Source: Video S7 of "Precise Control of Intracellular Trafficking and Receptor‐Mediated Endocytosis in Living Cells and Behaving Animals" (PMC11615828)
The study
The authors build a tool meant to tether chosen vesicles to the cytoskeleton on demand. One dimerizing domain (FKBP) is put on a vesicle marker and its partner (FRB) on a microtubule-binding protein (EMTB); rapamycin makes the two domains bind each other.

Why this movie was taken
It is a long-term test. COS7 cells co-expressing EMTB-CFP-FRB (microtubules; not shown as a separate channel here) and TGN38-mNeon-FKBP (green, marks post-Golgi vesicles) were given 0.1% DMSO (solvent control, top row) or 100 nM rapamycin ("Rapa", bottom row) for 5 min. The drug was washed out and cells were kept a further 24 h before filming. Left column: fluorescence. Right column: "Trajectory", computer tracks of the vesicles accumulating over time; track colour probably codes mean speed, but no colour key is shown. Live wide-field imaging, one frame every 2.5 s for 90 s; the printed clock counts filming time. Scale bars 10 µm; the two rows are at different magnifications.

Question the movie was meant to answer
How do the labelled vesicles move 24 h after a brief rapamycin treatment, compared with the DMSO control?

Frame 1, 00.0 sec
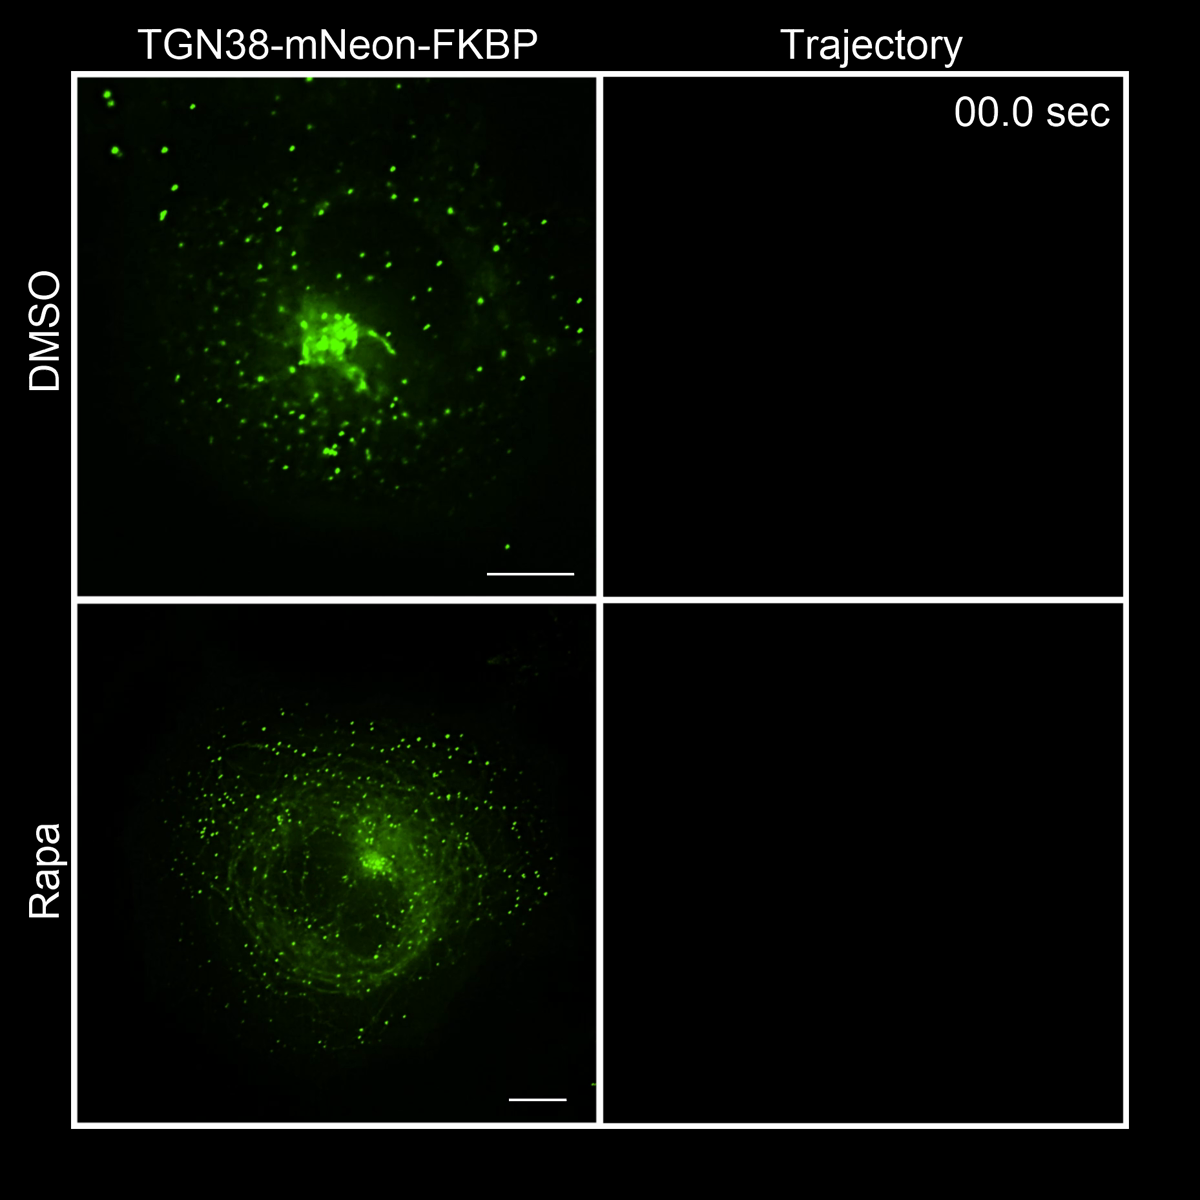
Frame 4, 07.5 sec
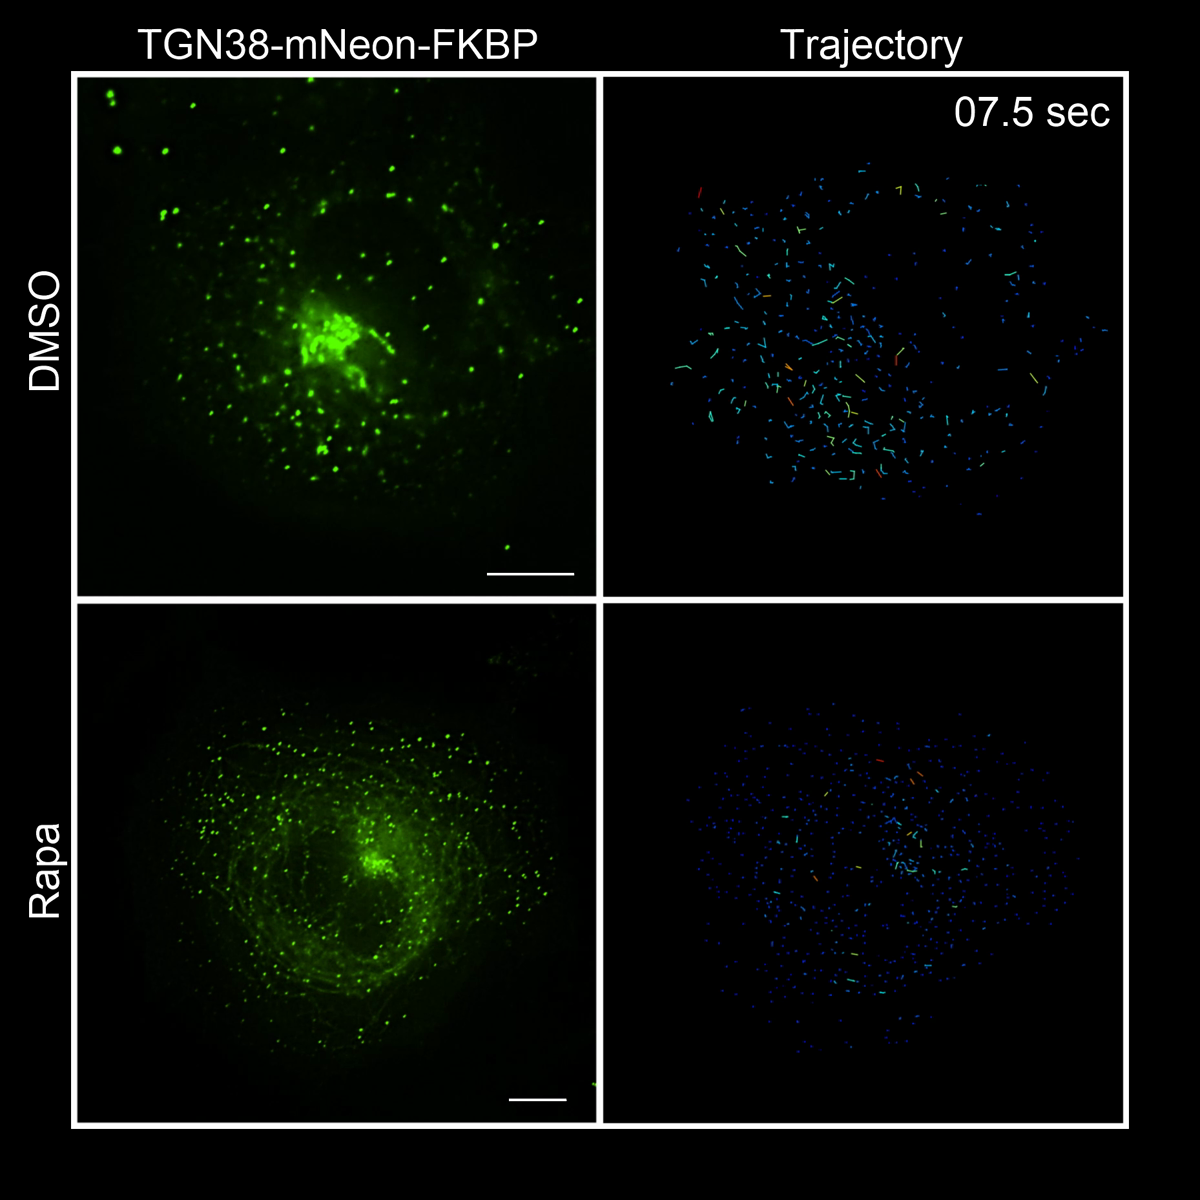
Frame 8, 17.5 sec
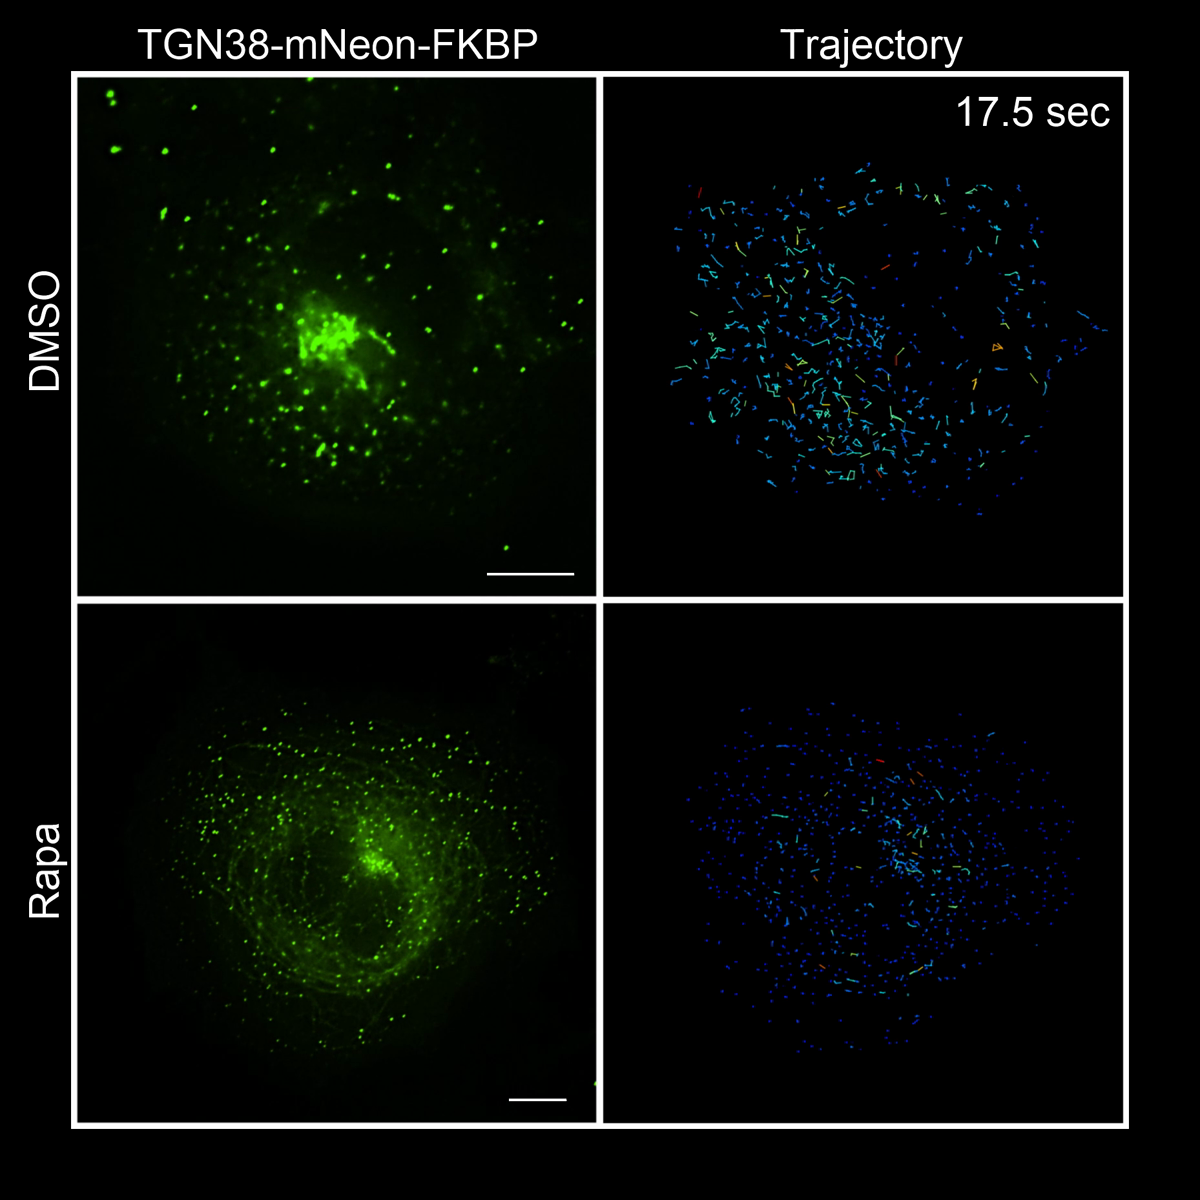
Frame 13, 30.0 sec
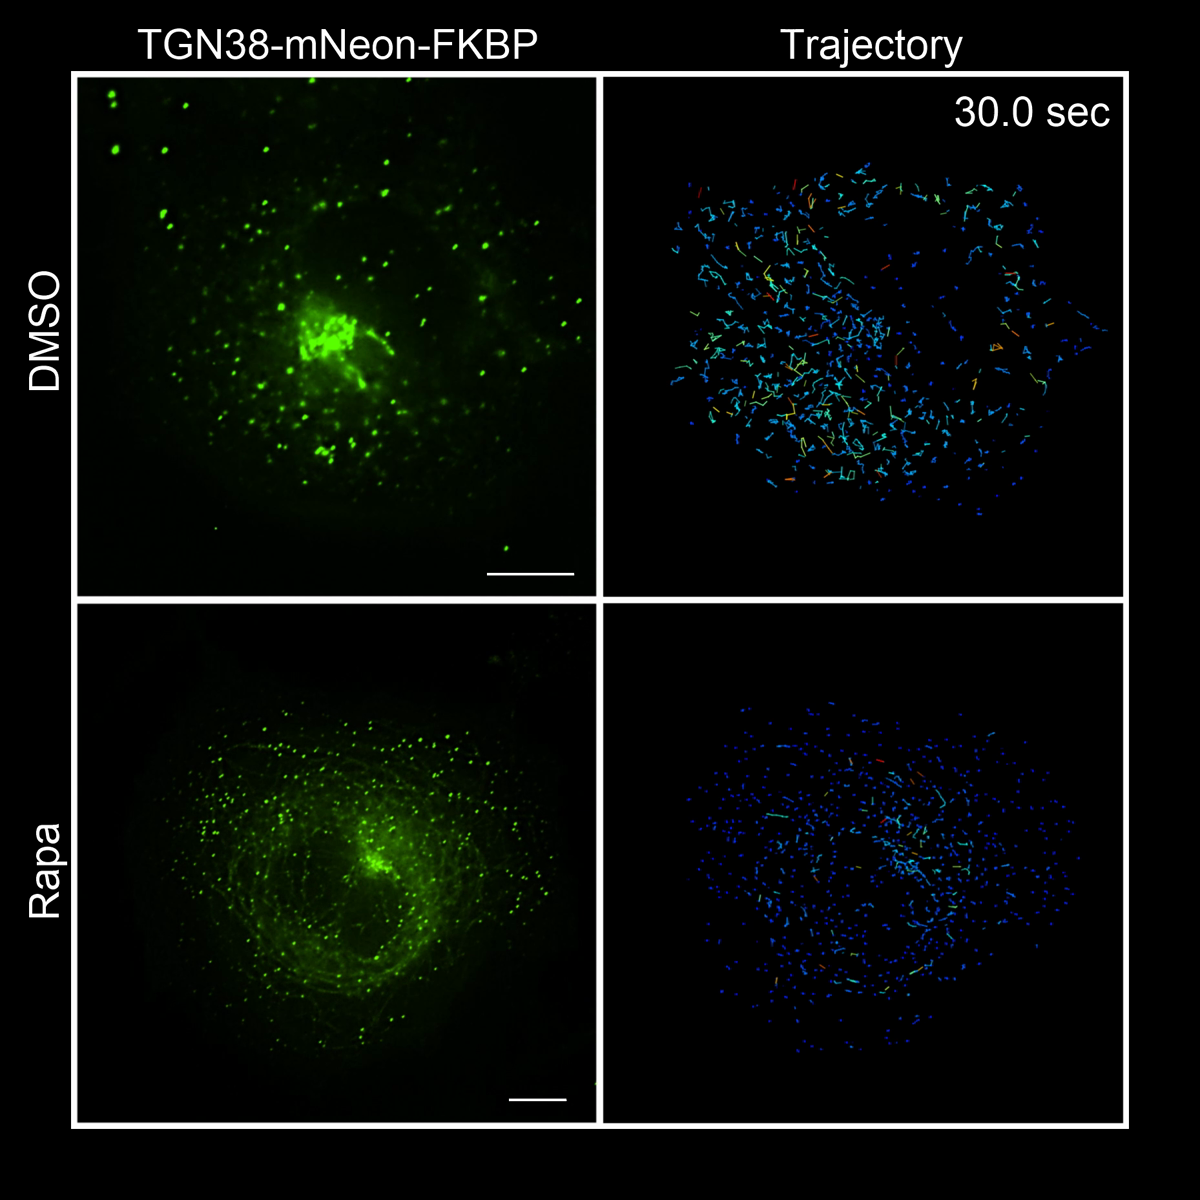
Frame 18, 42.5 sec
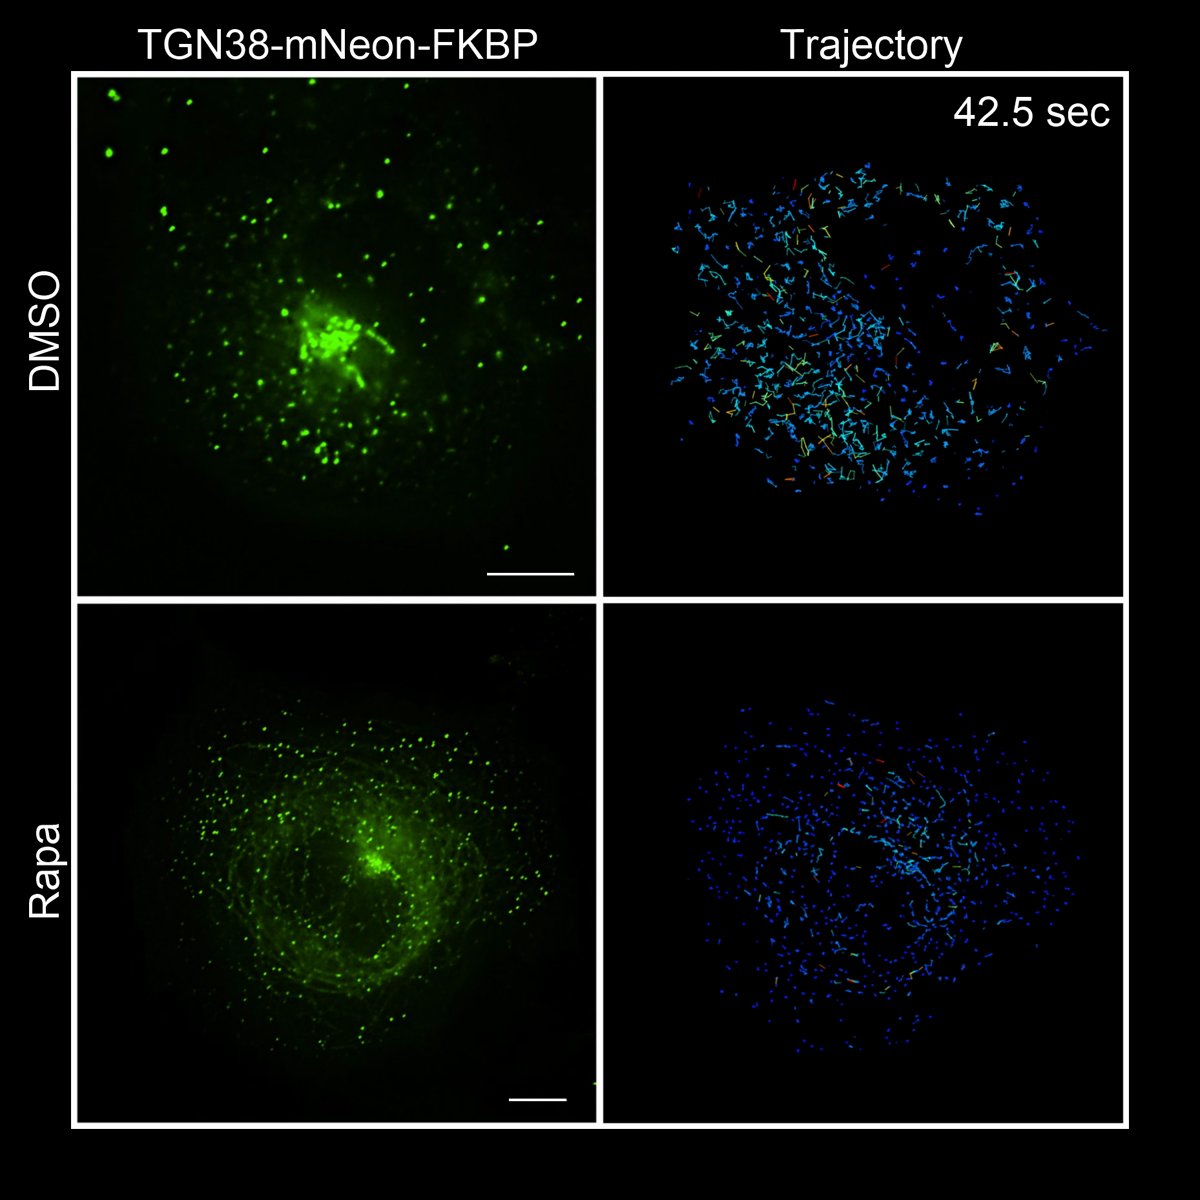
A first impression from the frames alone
A transmembrane cargo draws continuous, microtubule-like filaments a day after the pulse. Seen: faint curved filaments persist for 90 s in the rapamycin cell and are absent in the DMSO cell. Known: TGN38 spans membrane, so intact protein cannot coat a microtubule without membrane. Inference: the filaments may be thin TGN38-bearing tubules or ER zippered along EMTB-coated microtubules, unresolved rows of small tethered carriers, or a cleaved soluble mNeon-FKBP fragment bound to EMTB-FRB. If ER holding newly made TGN38 is captured, the tool would restrain cargo before it reaches the Golgi, which would also fit the small Golgi pool. If it is a cleaved fragment, the filaments say nothing about vesicle tethering.

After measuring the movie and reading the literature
Vesicle marker outlines filaments after tethering drug
In all three cells seen with both the tagged vesicle marker TGN38 and the tethering drug, part of the marker draws thin, microtubule-like lines, and in the two cells filmed through drug addition the lines appear within about half a minute, so they are not a day-later change.

What the lines are made of cannot be settled here: no ER, tubulin or lumenal label, blot or FRAP was found. What can be settled is whether they are real and when they form.

TGN38 spans the membrane, so its label should mark the Golgi and discrete carriers. In the rapamycin cell it also marks thin curved lines around the nuclei and in the lamella. At matched pixel size and threshold there are 50 elongated ridge pieces against none in the DMSO cell, largely stationary for 90 s. With one cell per arm and separate contrast, that alone is weak.

Other movies supply the test. Lines occur in 3 of 3 cells given TGN38-mNeon-FKBP, FRB-tagged microtubules and rapamycin, and in 0 of 5 control cells (two of these judged by eye). In S4 and S8 the same cells lack them before drug and gain them within about 5-35 s; the ridge index rises 1.7-fold (EMTB) and about 1.4-fold (Tau), and 20-s persistence reaches about 0.9. TGN38-mNeon without FKBP shows no rise in rapamycin, in the one cell available. This rejects CFP bleed-through and corrects the framing: "a day after the pulse" is not special. That the 24-h lines are the acute ones persisting is inference from different cells.

Several results go against a membrane reading. Free mNeon-FKBP coats microtubules in S3; Rab5b and Rab11a, which have cytosolic pools, give the same pattern while membrane-spanning LAMP1 and VAMP2 do not; the S8 low background falls slightly as lines form. For membrane: free mNeon-FKBP floods the nucleus (216 against 18), but the DMSO TGN38 nucleus is no brighter than cytoplasm, and some puncta look elongated after drug (by eye). I put membrane at 55% and a soluble fragment at 35%. My ridge index is also unspecific: peroxisomes scored 1.20 without visible lines. Overlap with microtubules was only weakly supported. Restraint of cargo before the Golgi is untested.

Fig. S7b prints the lines in this same cell beside an EMTB image with a similar ring, but the legend is silent and only velocity is plotted. The nearest paper opened, on Sec61beta, shows ER bundled along microtubules in COS-7 cells; membrane-microtubule linkers spread membrane in vitro. What is left as new is small: TGN38 signal turns filamentous soon after inducible tethering, a caveat for a tool scored by tracking puncta.

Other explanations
1) Cleaved or misinserted soluble mNeon-FKBP on EMTB-FRB, about 35%. For: free mNeon-FKBP decorates microtubules (S3); Rab5b and Rab11a pattern, LAMP1 and VAMP2 negative; S8 low background falls. Against: no nuclear enrichment in the one DMSO cell measured, though nuclear and cytoplasmic ranges overlap and a fragment kept out of the nucleus is not excluded.
2) CFP bleed-through, under 3%. Against: no lines before drug in the same S4 and S8 cells, nor in 0 of 5 controls carrying EMTB-CFP-FRB.
3) Rows of ordinary separate puncta, about 5%. Against: continuous dim lines several um long between puncta. Unresolved rows of small carriers belong to the main explanation.
4) Moving tubules made visible only by stopping, under 5% as sole cause. For: dim mobile structure exists before drug. Against: single-frame ridge index rises too.
5) ER capture restraining cargo before the Golgi: untested; the smaller Golgi pool is 1 cell against 1, at different contrast and scale.

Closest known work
Nearest, PMC6019657 (opened): overexpressed Sec61beta binds microtubules and bundles ER along them in COS-7 cells, seen live with an ensconsin label. Same: linking a membrane protein to microtubules aligns its membrane along them. Differs: constitutive, ER resident, no inducible tether, no TGN38.
PMC11615828 (source, opened by passages): rapamycin moves cytosolic mNeon-FKBP onto EMTB-FRB microtubules and halts TGN38 vesicles; TGN38 lines printed in Fig. S7b but not described.
PMC7090928 (opened): in vitro, membrane-bound linkers spread membrane and tubes along microtubule shafts. Same: a physical mechanism that could give lines. Differs: EB3 and artificial vesicles.
PMC8732269 and PMC10928510: seen in search only, not opened; related topics.
Left as new: only that TGN38 signal becomes filamentous within about half a minute of inducible tethering, and is filamentous in one cell at 24 h. Seven searches found no report of it.

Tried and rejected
Bleed-through: rejected by pre-drug frames and controls. Overlap of S8 green lines with CFP microtubules in the small composite: r 0.35 at zero shift, best 0.44 after drug, against 0.14 (best 0.22) before; but post-drug green against pre-drug CFP was only 0.18, and the composite mixes channels at about 74 px, so it does not establish overlap. Fig. S7b compared by eye only. Nuclear brightness test argues against a free fragment but is wide-field, display-scaled and from one cell. Ridge index across S4 markers is unspecific (Rab5b 1.18, peroxisomes 1.20), so LAMP1 and VAMP2 negatives rest on pictures too. Golgi-pool and ER-retention claims: not testable from one cell per arm.

